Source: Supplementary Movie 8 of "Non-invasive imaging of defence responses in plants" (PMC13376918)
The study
The authors engineer plants that glow by themselves, using the fungal bioluminescence pathway with the luciferase gene under a hormone-responsive promoter. They film the plants with consumer cameras to follow jasmonic acid and salicylic acid signalling during wounding and attack by pests and pathogens.

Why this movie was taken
It belongs to a set comparing plain needle wounding, needles dipped in whitefly extract (homogenised whiteflies in phosphate buffer) and live whitefly infestation, in constitutive, jasmonate and salicylate reporter lines. Here a leaf of a 4-week-old Nicotiana benthamiana plant carrying the jasmonate reporter (pORCA3-nnLuz) was pricked with needles dipped in the extract. Single panel; false colour shows luminescence intensity, from black/blue (low) through purple and orange to white (high), on a 0-1008 scale with no stated units. Each picture is a 30 s exposure, taken every 30 min for about 7 days; the printed clock runs from 0 to 165 hours. No scale bar; the pricked sites are not marked.

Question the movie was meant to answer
Does light from the jasmonate reporter change after pricking with whitefly extract, and if so, where and when?

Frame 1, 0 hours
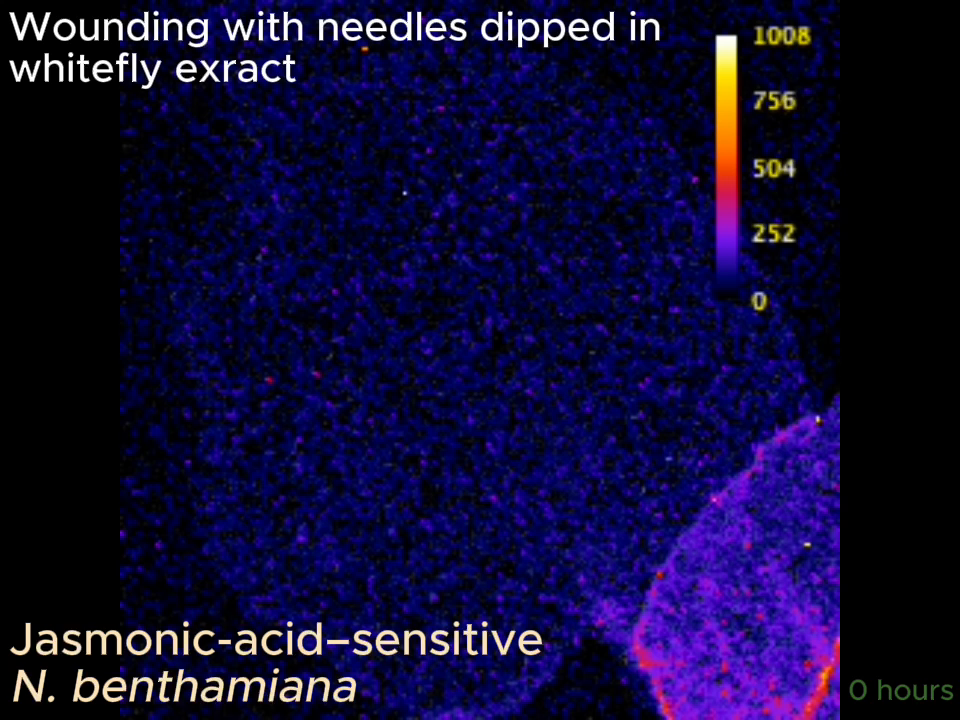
The subject is a *Nicotiana benthamiana* leaf that reports its own jasmonate signalling as light. In plants generally, wounding damages cells and triggers synthesis of jasmonoyl-isoleucine, whose receptor COI1 marks JAZ repressors for destruction and so frees MYC-type transcription factors. The ORCA3 promoter, from a jasmonate-responsive *Catharanthus* gene, should then drive the luciferase nnLuz. The other fungal enzymes convert the plant's caffeic acid into luciferin, so light depends on substrate and oxygen as well as promoter activity, and it lags behind the hormone by the time needed to make the enzyme. Pricking with whitefly extract combines mechanical damage with insect-derived molecules, so this movie alone cannot separate their effects.

At clock 0 the broad leaf filling most of the field, probably the pricked one, already has a weak basal output: its blade stands just clear of the dark surroundings, more so toward its base, and no cluster of bright spots reveals puncture sites. A second leaf or young organ, partly in view beside it, glows at about an eighth of the scale and nearer a quarter along its margin and lower part. That probably reflects higher basal promoter activity or richer luciferin supply in younger tissue; thicker or curled edges could add to the rim. Isolated bright pixels are probably detector noise, not responding cells.

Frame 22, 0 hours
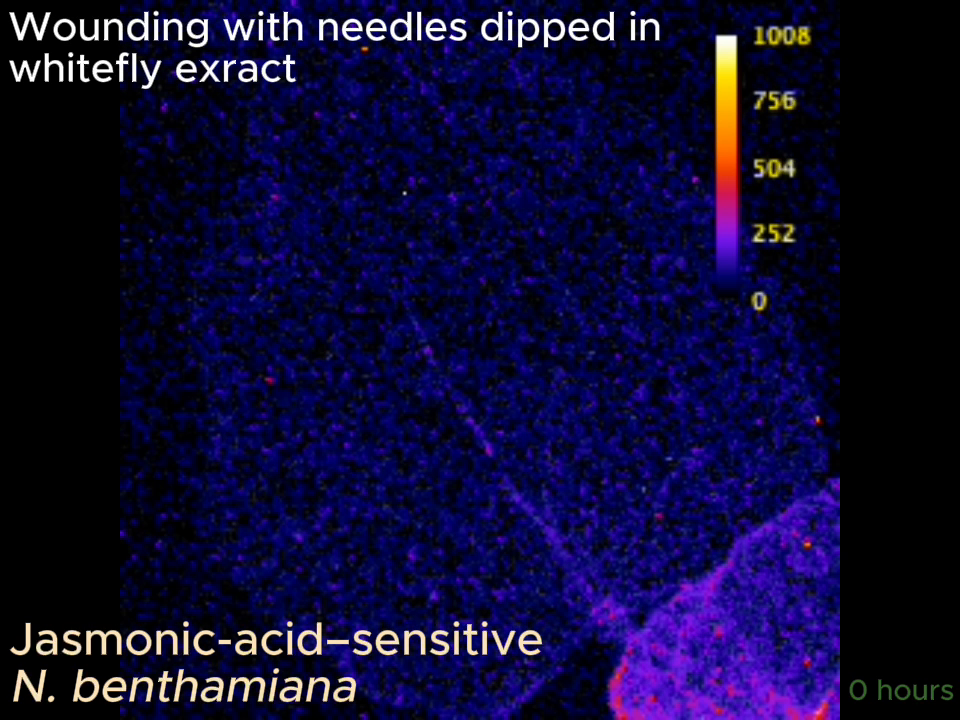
The large leaf switches on a visible glow along its main vein within the first hours. No midrib line shows in the first picture; one reaches about mid-blade by 1 hour and levels off by about 2-2.5 hours, still below about a quarter of the scale, while the blade beside it does not change. Vein-only brightening with the midrib staying in place makes a simple display or focus change unlikely, so jasmonate-driven promoter activity is a candidate. In wounded *Arabidopsis*, jasmonoyl-isoleucine rises within minutes and spreads along vascular connections (PMC6218591), which leaves time to make enzyme. Yet the midrib of the plain-needle companion plant also brightens over its first 1.5 hours, so wounding, handling or the start of imaging can explain it without extract. Lignin-forming vein cells also handle caffeoyl compounds, so luciferin supply could contribute.

In the blade between the midrib and the younger leaf, a faint streak also begins to stand out after about 1-2 hours; it could be a side vein or a wounded spot.

The younger leaf shifts away from the large leaf with leaf movement or growth. The printed clock advances only in 5-hour steps, so these images span about 3.5 hours of recording although it still reads 0. Several bright pixels stay fixed as the younger leaf moves, supporting the detector-noise reading.

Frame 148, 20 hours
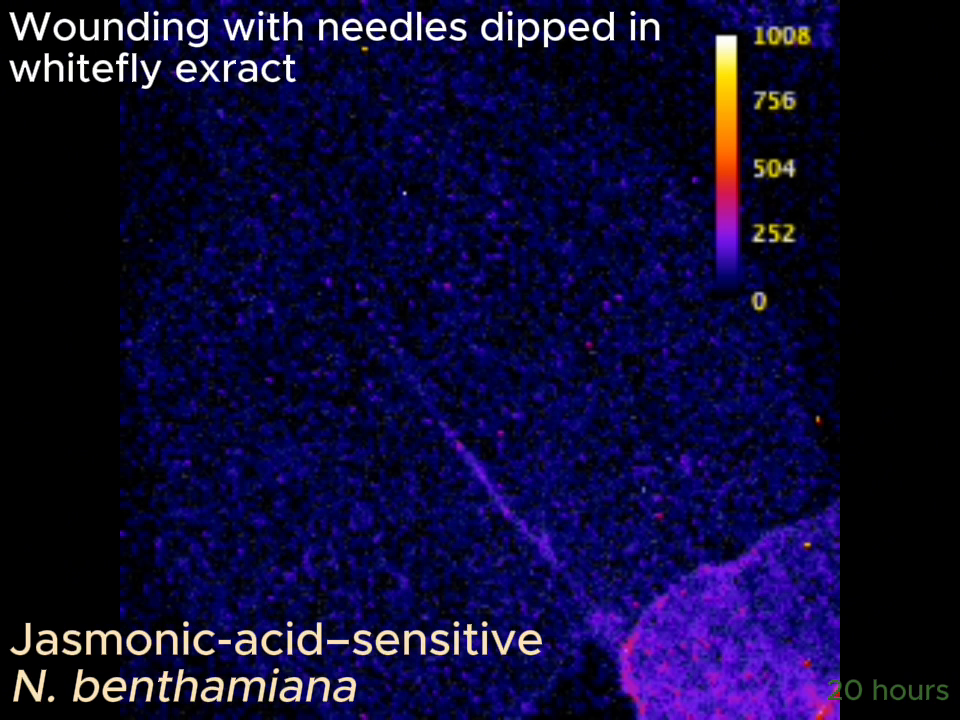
The large leaf keeps its vein glow on through the first day and gains one faint local streak, but no spreading jasmonate wave. In pictures averaged over several hours, a short streak in the blade near the leaf base, between the midrib and the younger leaf, strengthens to a peak at about 15-18 hours and has mostly sunk back by 23-26. It keeps its place in the leaf and is longer than a hot pixel, although a hot pixel lies near it. Rising over hours and fading within a day suits a small wound-induced jasmonate pulse, but a side vein would look similar, and the pricked sites are unmarked. In the plain-needle companion movie, stronger local patches also emerge within hours, so nothing here requires the extract. Whitefly feeding can suppress jasmonate defence in *Arabidopsis* and tomato (PMC6064940); whether extract does so here remains a guess.

The midrib line persists to about mid-blade, and two patches along it brighten over the day, the lower one visible from about 4-8 hours. Vein cells therefore add output or luciferin while the blade holds steady or slips.

The younger leaf draws back from the large leaf's base by about 5 hours, then covers it again by 10, with little lasting change in output. This reversal suggests daily leaf movement more than growth alone.

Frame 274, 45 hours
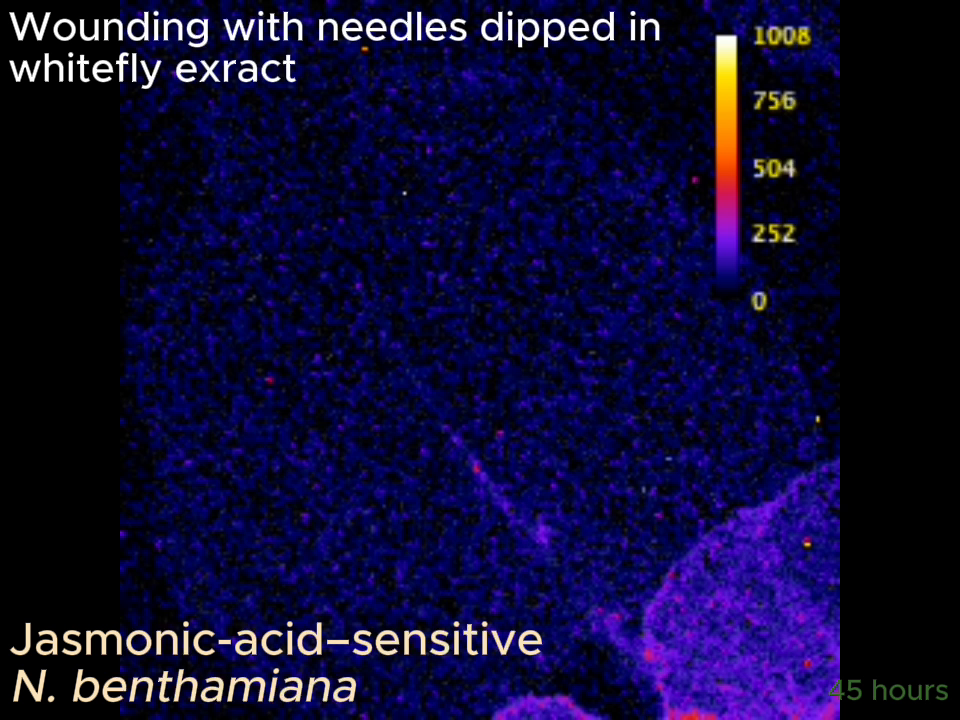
The large leaf's jasmonate output stays confined to its midrib through 45 hours, with no new focus or halo in the blade. Averaged over several hours, the midrib remains one line reaching toward mid-blade; its far part weakens a little and is easily lost in single noisy pictures. The two brighter patches on it hold almost constant, the lower one since well before 25 hours, which favours fixed anatomy such as vein junctions, though with the pricked sites unmarked a wound cannot be excluded. The blade itself loses part of its weak glow, most clearly after 20 hours, while the surroundings stay equally dark. Basal promoter activity or luciferin supply in the blade is probably falling, and the vein keeps its output better.

The younger leaf draws back from about 20 to 30-36 hours, roughly a day after its retreat near 5, then advances further by 40. This strengthens the case for daily movement, probably with expansion added. Its output falls only modestly, and its rim is less bright. By 45 hours another glowing organ, probably a young leaf, enters beside it, so the stronger glow is not unique to one leaf.

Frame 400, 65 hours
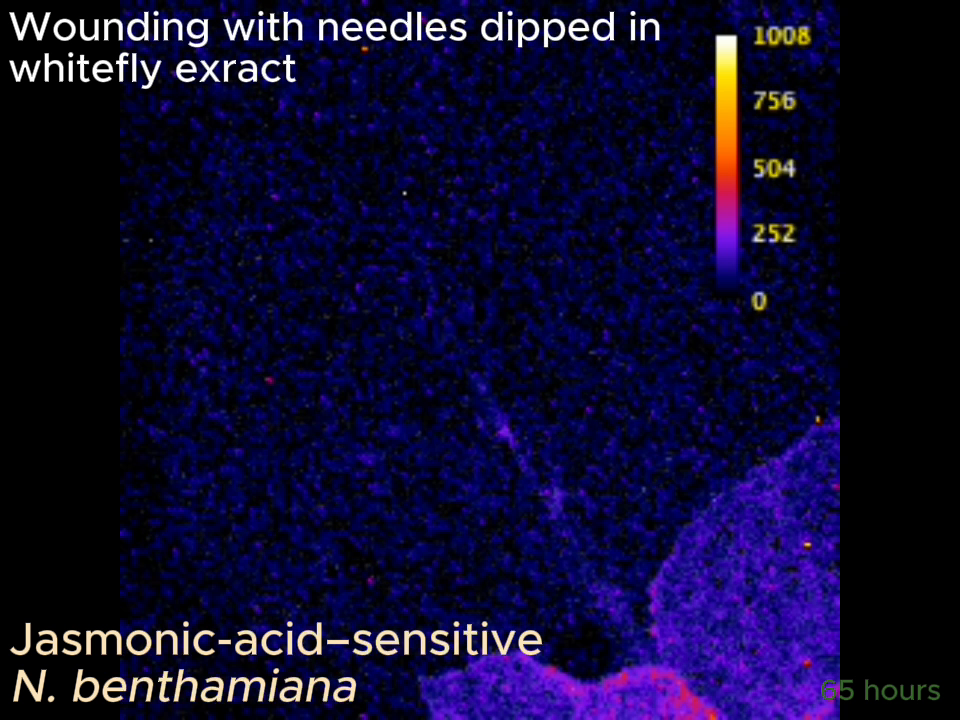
The large leaf shows no new rise in jasmonate-reporter output through 65 hours: no focus or halo appears and its blade keeps losing its faint glow. The leaf changes posture near 50 hours, so that its midrib swings to a steeper line. The vein dims briefly during the swing and is as strong as before near 60-65, reaching well up the blade, so posture rather than a new pulse of signalling explains the flicker. Two patches along it travel with the leaf and keep their place in its tissue; neither spreads as an expanding wound response would.

The younger leaf dips slightly near 55 hours, then advances, which fits a daily rhythm on top of expansion. Its glow dims slightly while areas without leaf stay equally dark, so the loss belongs to the plant, perhaps because expanding cells dilute enzyme and substrate. Beside it, the other young tissue withdraws and returns farther into view by 65 hours. Its margin averages about a quarter to a third of the scale, probably reflecting high basal output in young cells or overlapping blades, not necessarily a systemic wound signal.

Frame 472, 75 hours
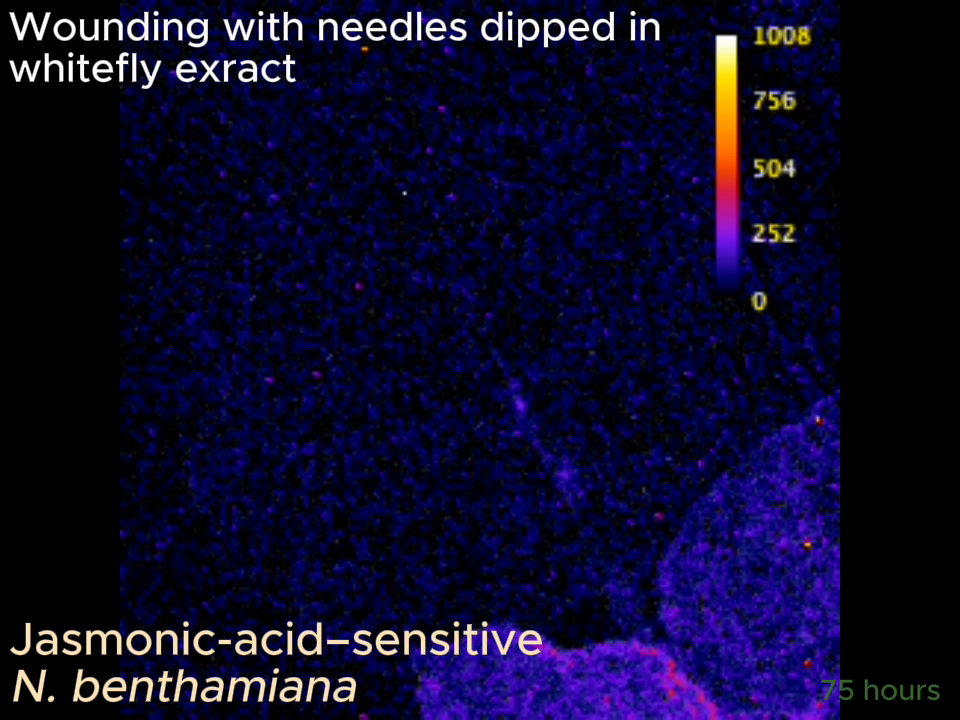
The large leaf gives no slow or delayed jasmonate-reporter wave three days into the recording; instead its remaining glow weakens. The midrib's contrast roughly halves between about 65 and 75 hours, and its two patches dim together while keeping their spacing, which favours fixed vein anatomy, such as junctions, over spreading wound signalling. The blade sinks further toward the dark surroundings.

The younger leaf beside it gradually loses about a third of its output, and its rim now barely stands out from its blade. Because the areas without leaf do not darken, the loss is the plant's rather than the camera's background. Dilution by expansion, falling basal promoter activity or scarcer luciferin could explain it. Its lower margin draws back slightly from about 70 hours, while its upper edge extends, suggesting a tilt on top of growth.

The neighbouring young tissue smooths from a notched outline into one dome as its margin dims. Unfolding or shifting overlap between blades probably contributed to that earlier bright edge, weakening the case for a systemic wound signal.

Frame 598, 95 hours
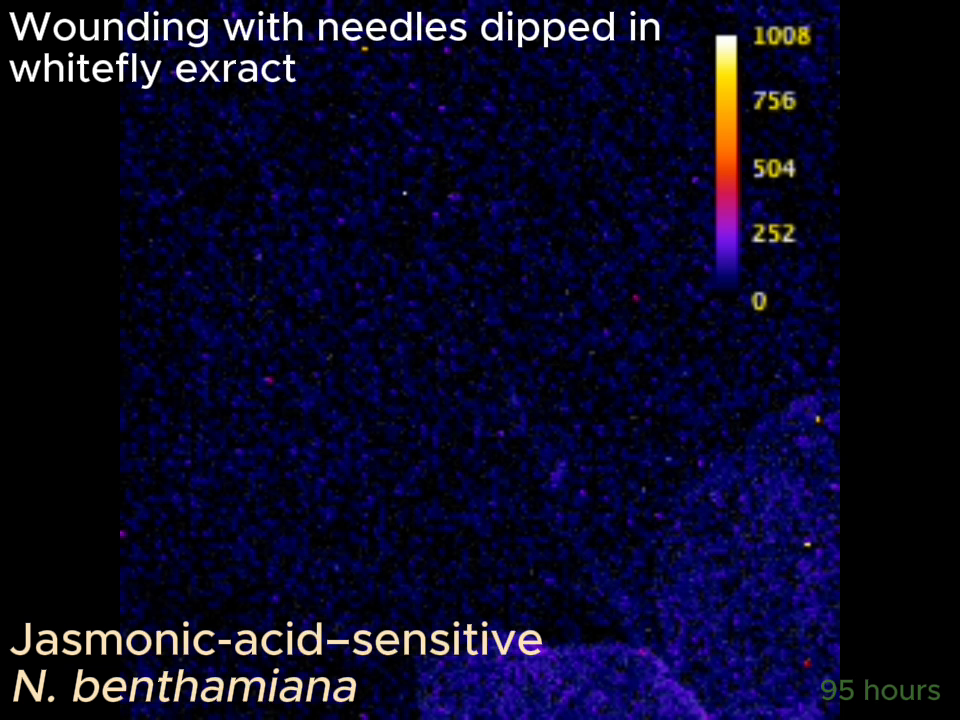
The plant's reporter output falls in all visible organs between 75 and 95 hours, and the large leaf still shows no delayed jasmonate response. Its blade is now close to the dark surroundings. Averaged over several hours, both midrib patches persist and fade together, halving mainly after about 90 hours, the opposite of a growing wound focus.

The younger leaf also loses more than half its output, with its margin nearly merging with the background. The neighbouring dome darkens by nearly half, losing most of its bright rim. Because both outlines move little, the earlier idea of dilution by expansion now looks weaker, though growth outside the field could be missed.

A shared cause fits better. The companion plant with constitutive luciferase dims over the same hours, as do the plain-needle and whitefly jasmonate plants, so a fall limited to pORCA3 activity or caused by extract is less likely than a shortage of luciferin or energy, or a shared effect of the imaging conditions. Areas without leaf stay equally dark and fixed hot pixels stay bright, arguing against a rescaled display. Lower promoter activity could still add to the decline, since reporter light alone cannot distinguish less jasmonate signalling from less luciferin.

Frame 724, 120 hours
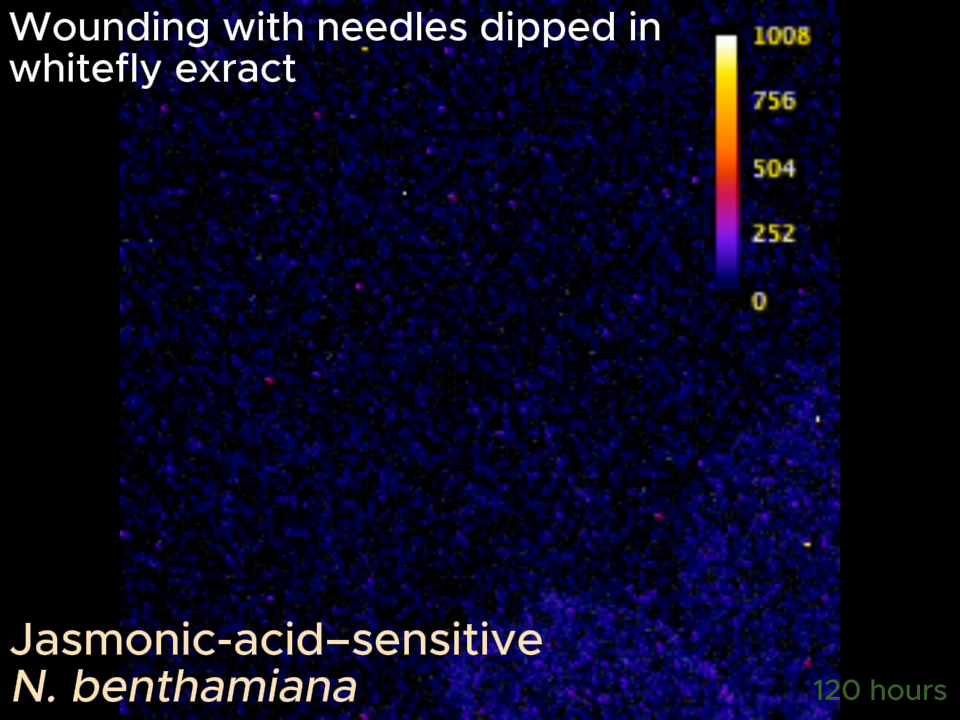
The large leaf still mounts no jasmonate-reporter response by 120 hours, five days into the recording: no puncture-like focus or halo appears in its blade. The two midrib patches remain faintly detectable near 100-115 hours when several pictures are averaged, then sink to the noise by about 120. This is the end of a continuous decline in vein output rather than a loss followed by a return; single pictures flicker because the signal is so weak.

The neighbouring young tissue narrows around 105-110 hours, then widens and pushes farther into view by 120, while the younger leaf withdraws modestly and then extends its upper edge. This resembles the earlier daily retreats and advances, probably with growth added. Both organs dim, and the dome loses its brighter rim as it advances. Dilution in expanding tissue is therefore possible again, alongside falling promoter activity or substrate, although a leaf rising out of focus would also spread its light.

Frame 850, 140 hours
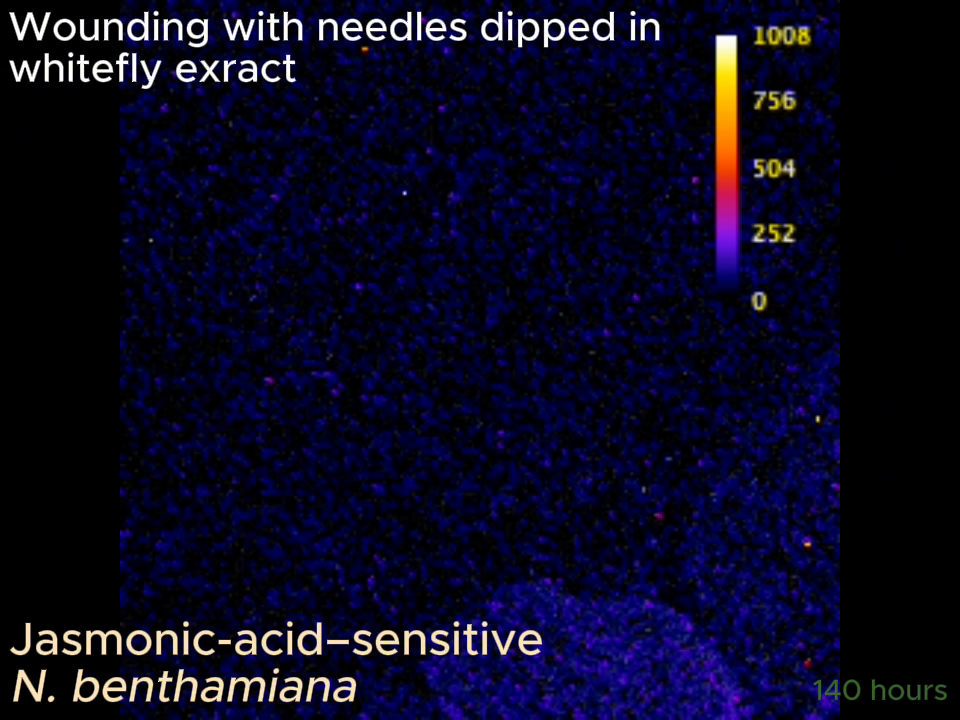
The large leaf still shows no jasmonate-reporter response at 140 hours: no foci or halo appear, and its midrib gives at most a trace at the limit of detection.

The two young organs stop dimming for much of this interval. The younger leaf holds a weak, roughly constant output to about 138 hours and only then slips, so its poor outline reflects its low signal rather than continued loss throughout. The neighbouring dome brightens by about a third after 120 hours and is better defined from about 130. A pause in both argues against a steady, irreversible loss of luciferin or energy. The dome's gain could reflect fresh output in growing cells, but it could also have moved back into focus or turned toward the camera, so it does not establish higher jasmonate signalling.

The dome draws back around 125-130 hours, briefly showing a notch, then advances and rounds out again. Coming roughly a day after its narrowing near 105-110 hours, this supports daily leaf movement and changing overlap or curl at its margin, rather than steady growth alone.

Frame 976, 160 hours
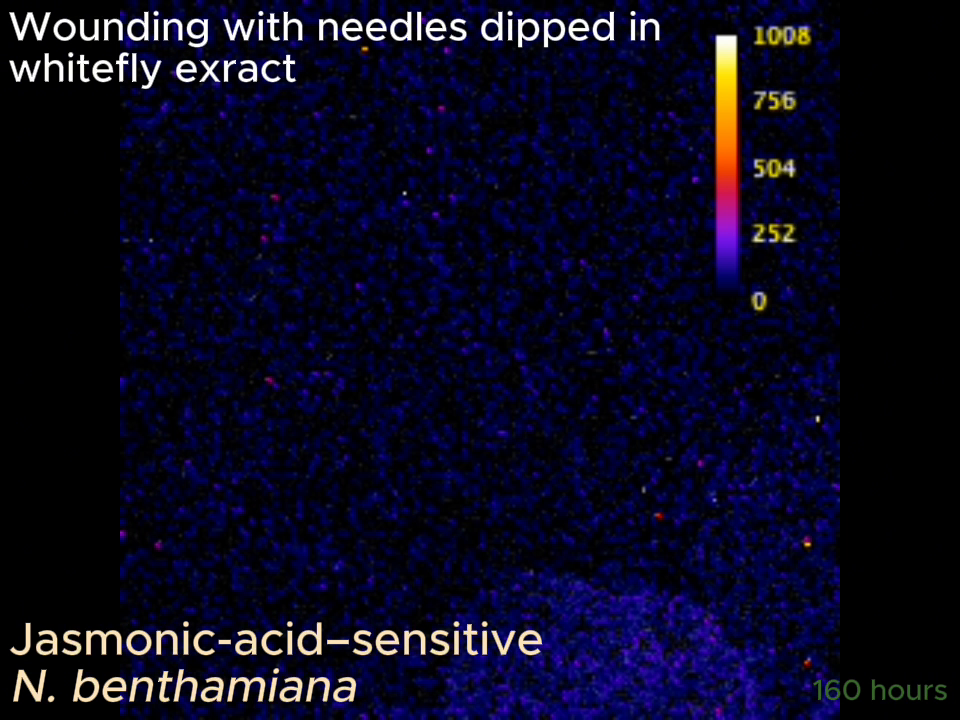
The large leaf still shows no jasmonate-reporter response at 160 hours, close to the end of the recording: its midrib is lost and its blade is almost as dark as the areas without leaf. The early midrib glow and the young organs show that the light pathway can work in this plant, so a wholly dead reporter is unlikely. By now, mature blade cells may lack the luciferin or enzyme to reveal a small or brief jasmonate pulse, so the late silence is no detectable response rather than proof of no signalling.

The neighbouring young organ loses light around 145-155 hours as its edge blurs and looks slightly notched, then partly recovers and is rounder by 160. The timing loosely matches the notch a day earlier, but the shift is small, so it adds only weak support for daily movement.

The younger leaf fades to a faint haze without outline and does not recover. The two organs now differ, which suggests local control of promoter activity or substrate on top of any plant-wide decline, though leaf angle could contribute.

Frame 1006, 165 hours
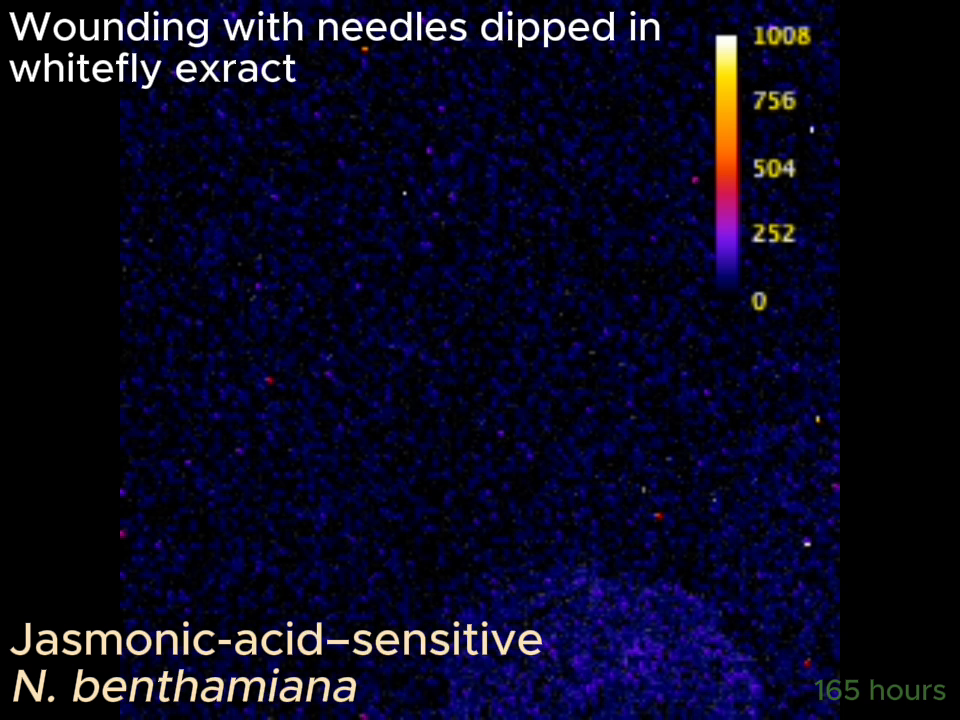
The plant does not visibly change its jasmonate-reporter output over the last 5 hours. The large leaf's blade and midrib are no longer distinguishable in single pictures, the neighbouring young organ keeps its weak glow with only frame-to-frame flicker at its edge, and the younger leaf remains a faint haze.

Over the week, then, this plant shows no spreading halo or delayed wave and nothing that can be assigned to the extract. Its only increases in the large leaf came early: the midrib lit within about 2 hours, its patches brightened over the first day, and a faint streak near the leaf base peaked at about 15-18 hours before fading. These fit a small wound response or ordinary vein physiology. Everything else was basal light, strongest in young tissue, that declined.

A response weaker than a dim mature blade can report could still have occurred. The plain-needle companion plant lights its midrib too and forms stronger local patches, but its leaf started several times brighter and may differ in age, so the contrast does not show that extract dampens signalling. The constitutive plant also dims over the week, so part of the late fading is probably not jasmonate-specific.

